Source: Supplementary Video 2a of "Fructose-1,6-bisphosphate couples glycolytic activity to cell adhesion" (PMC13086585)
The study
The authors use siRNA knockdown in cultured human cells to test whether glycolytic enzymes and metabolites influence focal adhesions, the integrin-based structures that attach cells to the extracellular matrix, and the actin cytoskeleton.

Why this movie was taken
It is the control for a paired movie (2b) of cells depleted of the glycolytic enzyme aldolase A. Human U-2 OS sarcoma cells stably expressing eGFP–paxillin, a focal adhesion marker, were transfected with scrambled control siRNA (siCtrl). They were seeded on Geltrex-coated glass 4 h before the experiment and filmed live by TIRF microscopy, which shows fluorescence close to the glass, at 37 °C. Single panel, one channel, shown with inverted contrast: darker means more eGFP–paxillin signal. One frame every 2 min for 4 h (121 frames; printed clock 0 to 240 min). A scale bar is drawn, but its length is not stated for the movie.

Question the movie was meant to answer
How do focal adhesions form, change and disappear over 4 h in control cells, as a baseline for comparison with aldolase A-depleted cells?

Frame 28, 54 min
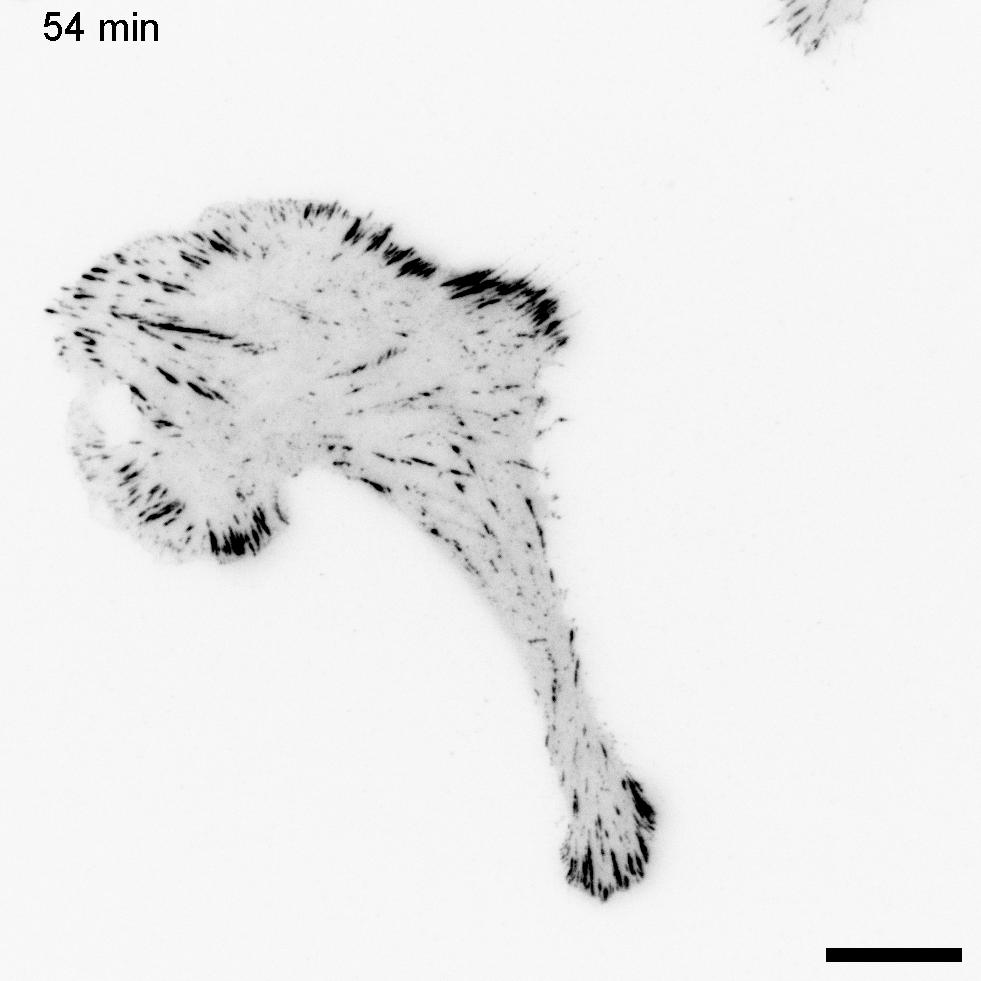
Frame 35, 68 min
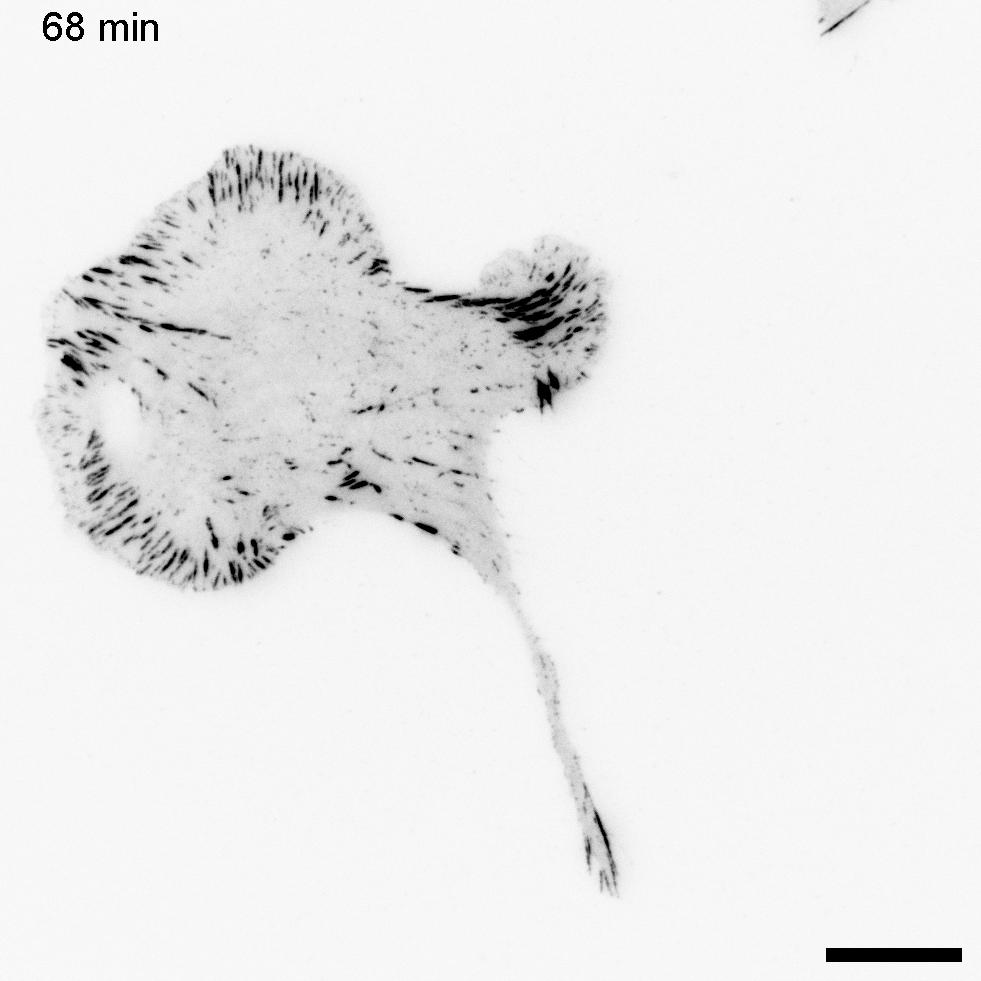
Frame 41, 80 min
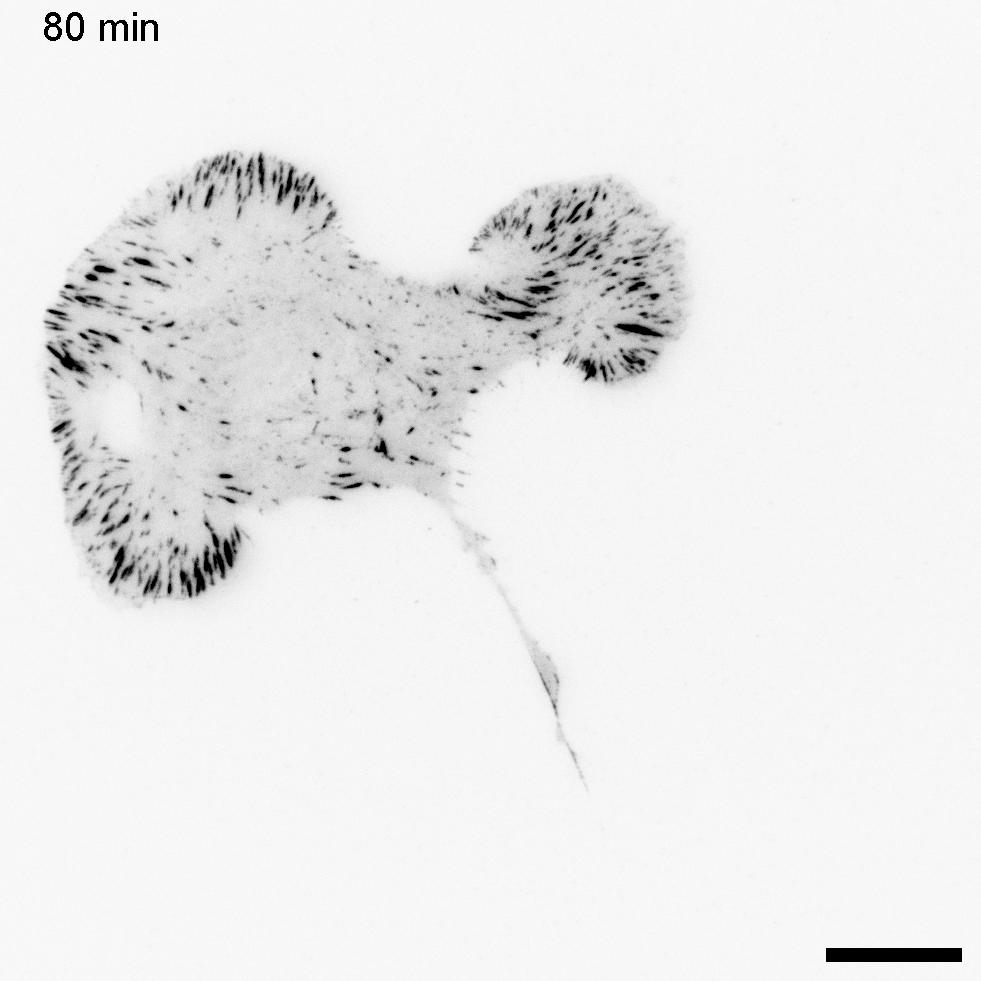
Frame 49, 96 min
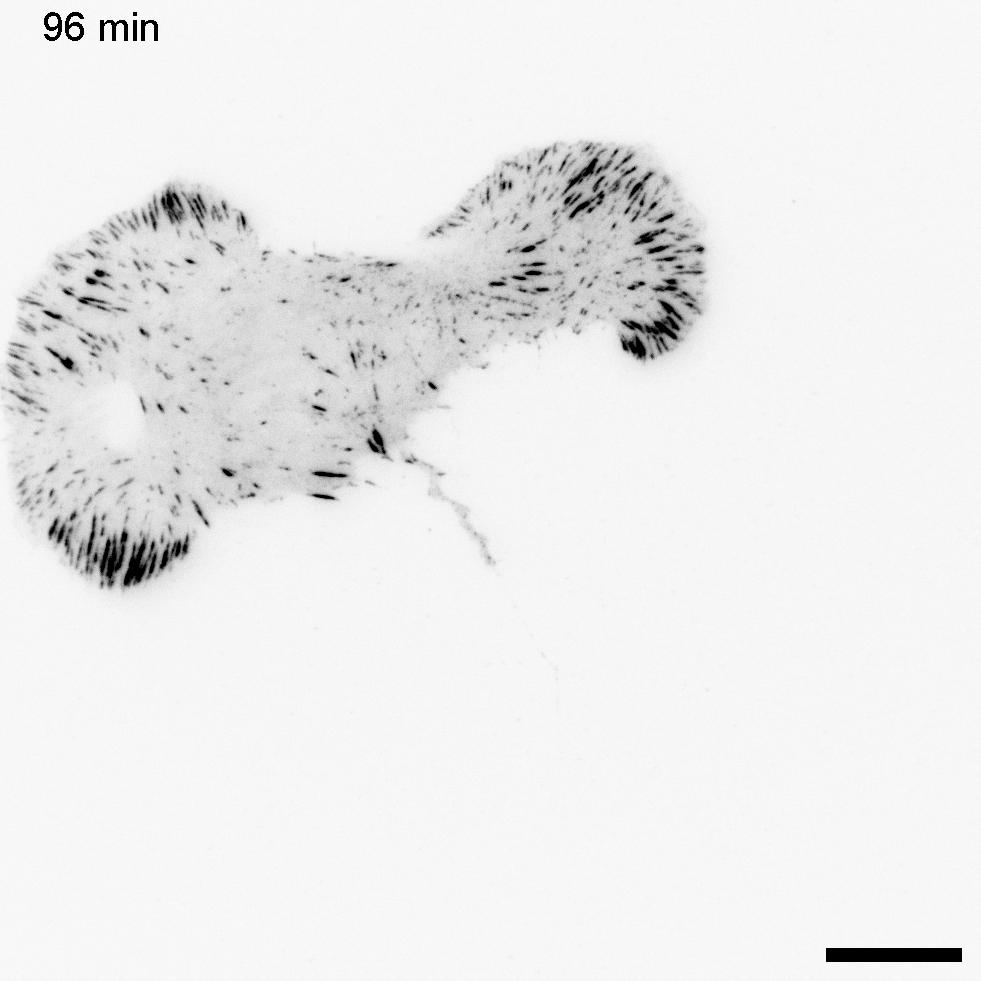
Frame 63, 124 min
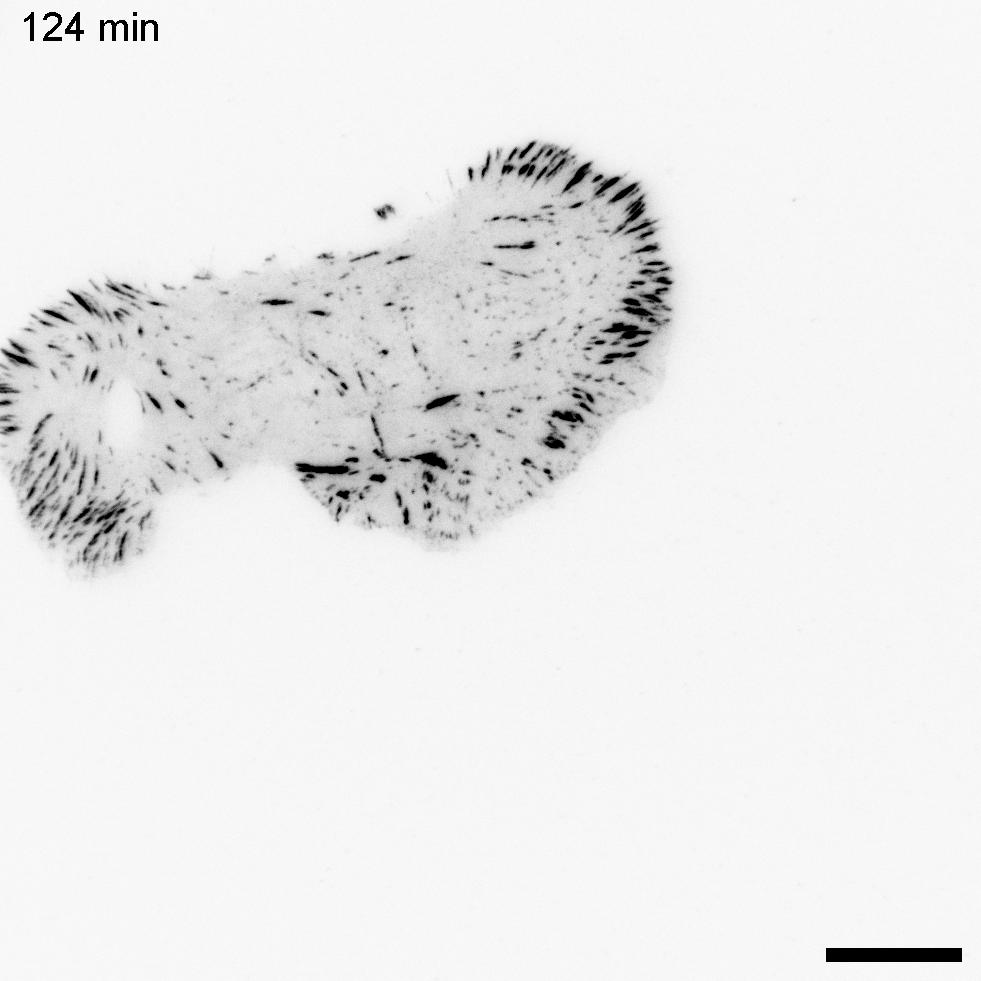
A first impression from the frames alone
The cell closes into a ring around a gap, then reopens it at a different place from where it first sealed. Seen: arms of the former tail meet on the outer side of the gap at about 54-68 min. The outer rim then looks continuous in paxillin signal. At 146-152 min the ring opens on the upper, body-facing side. A new lamella bridges that side at 152-158 min, and it opens there again by 222 min. Inference: two margins that were only touching or overlapping should part most easily at their seam. Opening elsewhere suggests the first seam had become continuous, possibly by self-fusion of the plasma membrane, making the cell temporarily ring-shaped. Established: membrane fusion that removes self-contacts has been reported in other cells. Overlapping lamellae or membrane arching over the gap could look the same in TIRF.

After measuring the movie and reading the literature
Cell closes around a gap, reopens elsewhere
In one filmed cancer cell, two lobes close around a small patch of glass the cell does not attach to, and the wall later gives way twice on another side, both times where the cell edge was already pulling in, so the movie does not show that the lobes fused.

No test of fusion is possible with this movie: it has one adhesion marker, no membrane or exchange marker and no height information. What can be tested is where and when the gap closed and opened, in one cell.

The first reader's sequence is real. At 46-52 min two lobes of the former tail flank an open bay; at 54 min the lower lobe meets the upper, enclosing an adhesion-free patch. The new joint is dim at first and matches the rest of the rim by about 78 min. The patch stays in place for nearly three hours. The upper side opens at 146-152 min, is bridged by a new lamella, and opens again at 222 min.

The first opening is about 43 pixels, or 75-80 degrees around the gap, from the first seal. The inference that the seam had therefore fused does not follow. In 2 of 2 openings, the side that opened was the thinnest just beforehand, because the cell margin was retracting towards the gap: 145 to 20 pixels, and 98 to 26. The first seam was by then under a wall about 80-90 pixels wide. The second opening lies near the second seal, so opening away from a seal is not a rule even here.

Two measurements limit my own reading. A third wall, on the lower side, was thinned to 16-20 pixels at 180-184 min and then thickened again without opening. And the young seam wall held at 13-30 pixels while it was protruding. Thinness is therefore not sufficient; whether retraction continues or protrusion resumes seems to matter, which is inferred. The young seam holding is also compatible with fusion, or with plain adhesion.

Whether a true hole existed is open. The patch carries more haze than a scatter model predicts after closure, and still does at 148-152 min with the wall open; one side is usually a broad ramp. This leans towards cell body arching over the patch, but control pixels can exceed the model by similar amounts.

The full cycle was seen in 0 of 3 other movies; self-folding without a lasting boundary in 2 of 3. In the source paper, Fig. 4e shows this cell and the gap is just visible in overview panels but unmarked; the text passages searched do not mention it. Self-fusion into tubes and torus-shaped cells is known. What remains is a single descriptive example; a membrane dye with confocal depth, or photobleaching one lobe, would decide.

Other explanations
Probabilities for what happened at the seam (exclusive): self-fusion 0.25; overlap or adhesion only 0.40; already connected above the glass 0.35.
1. Self-fusion, true ring. For: seam reaches rim brightness in about 24 min, adhesions and one smooth edge cross it, it survives while only 13-30 px wide, and it never parts in the 4 h; precedent in other cells. Against: 0 direct tests; an adherent unfused joint could do the same; opening place follows retraction.
2. Overlap or adhesion of lobes. For: dim seam for about 20 min. Against: no bright overlap band, weak because an upper sheet would be faint in TIRF.
3. Connected above the glass throughout. For: haze remains after opening, broad ramp, dim unattached patches are common in 1a and 2b. Against: at 46-52 min the bay is at open-bay level and the lobe is seen growing across it.
4. Fixed obstacle or non-adhesive spot. Explains the stationary gap and why it was not covered before; nothing visible, no brightfield; a stalled hole would look the same. Untested; does not explain opening place.
5. Imaging artefact (repeats, splices, clipping): rejected.

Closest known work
Nearest opened: PMC4401649 (Lenard 2015, passages by keyword). Zebrafish endothelial cells wrap round, touch themselves and self-fuse into a seamless tube; the reverse, splitting, is also described. It also summarises Sumida and Yamada 2013 (PMC3839738; I tried, not in the open collection): MDCK cells round micropillars take a torus shape and fuse on the far side. Same: one cell closing round a space and losing its seam. Differs: in vivo or epithelial cells and pillars, with fusion claimed.
PMC5490010 (passages): holes through flat endothelial cells after toxin, resealed by lamellipodia-like waves; differs in origin.
PMC7511357 (passages): protrusions bridge 4-8 µm non-adhesive gaps; differs, no reopening or self-contact in passages read.
Left as new: one spontaneous example in a U-2 OS cell on flat coated glass with opening, resealing and opening again. Not a new mechanism.

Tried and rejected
- Strict hole threshold (+6 grey) lost most gap frames; replaced by 50% of body. Hole detector finds the main gap in 34 sampled frames as positive control.
- Frames 91-93, which I first set aside as a box effect, were rerun with a fixed source and all directions: they are a real near-opening of the lower wall, and it counts against 'thin means open'.
- Overlap-brightness test at the seam: negative, cannot exclude overlap in TIRF.
- First scatter fit and second agree in trend; the second's control tail weakens it.
- High-gain view clipped to adhesions. Several searches irrelevant.

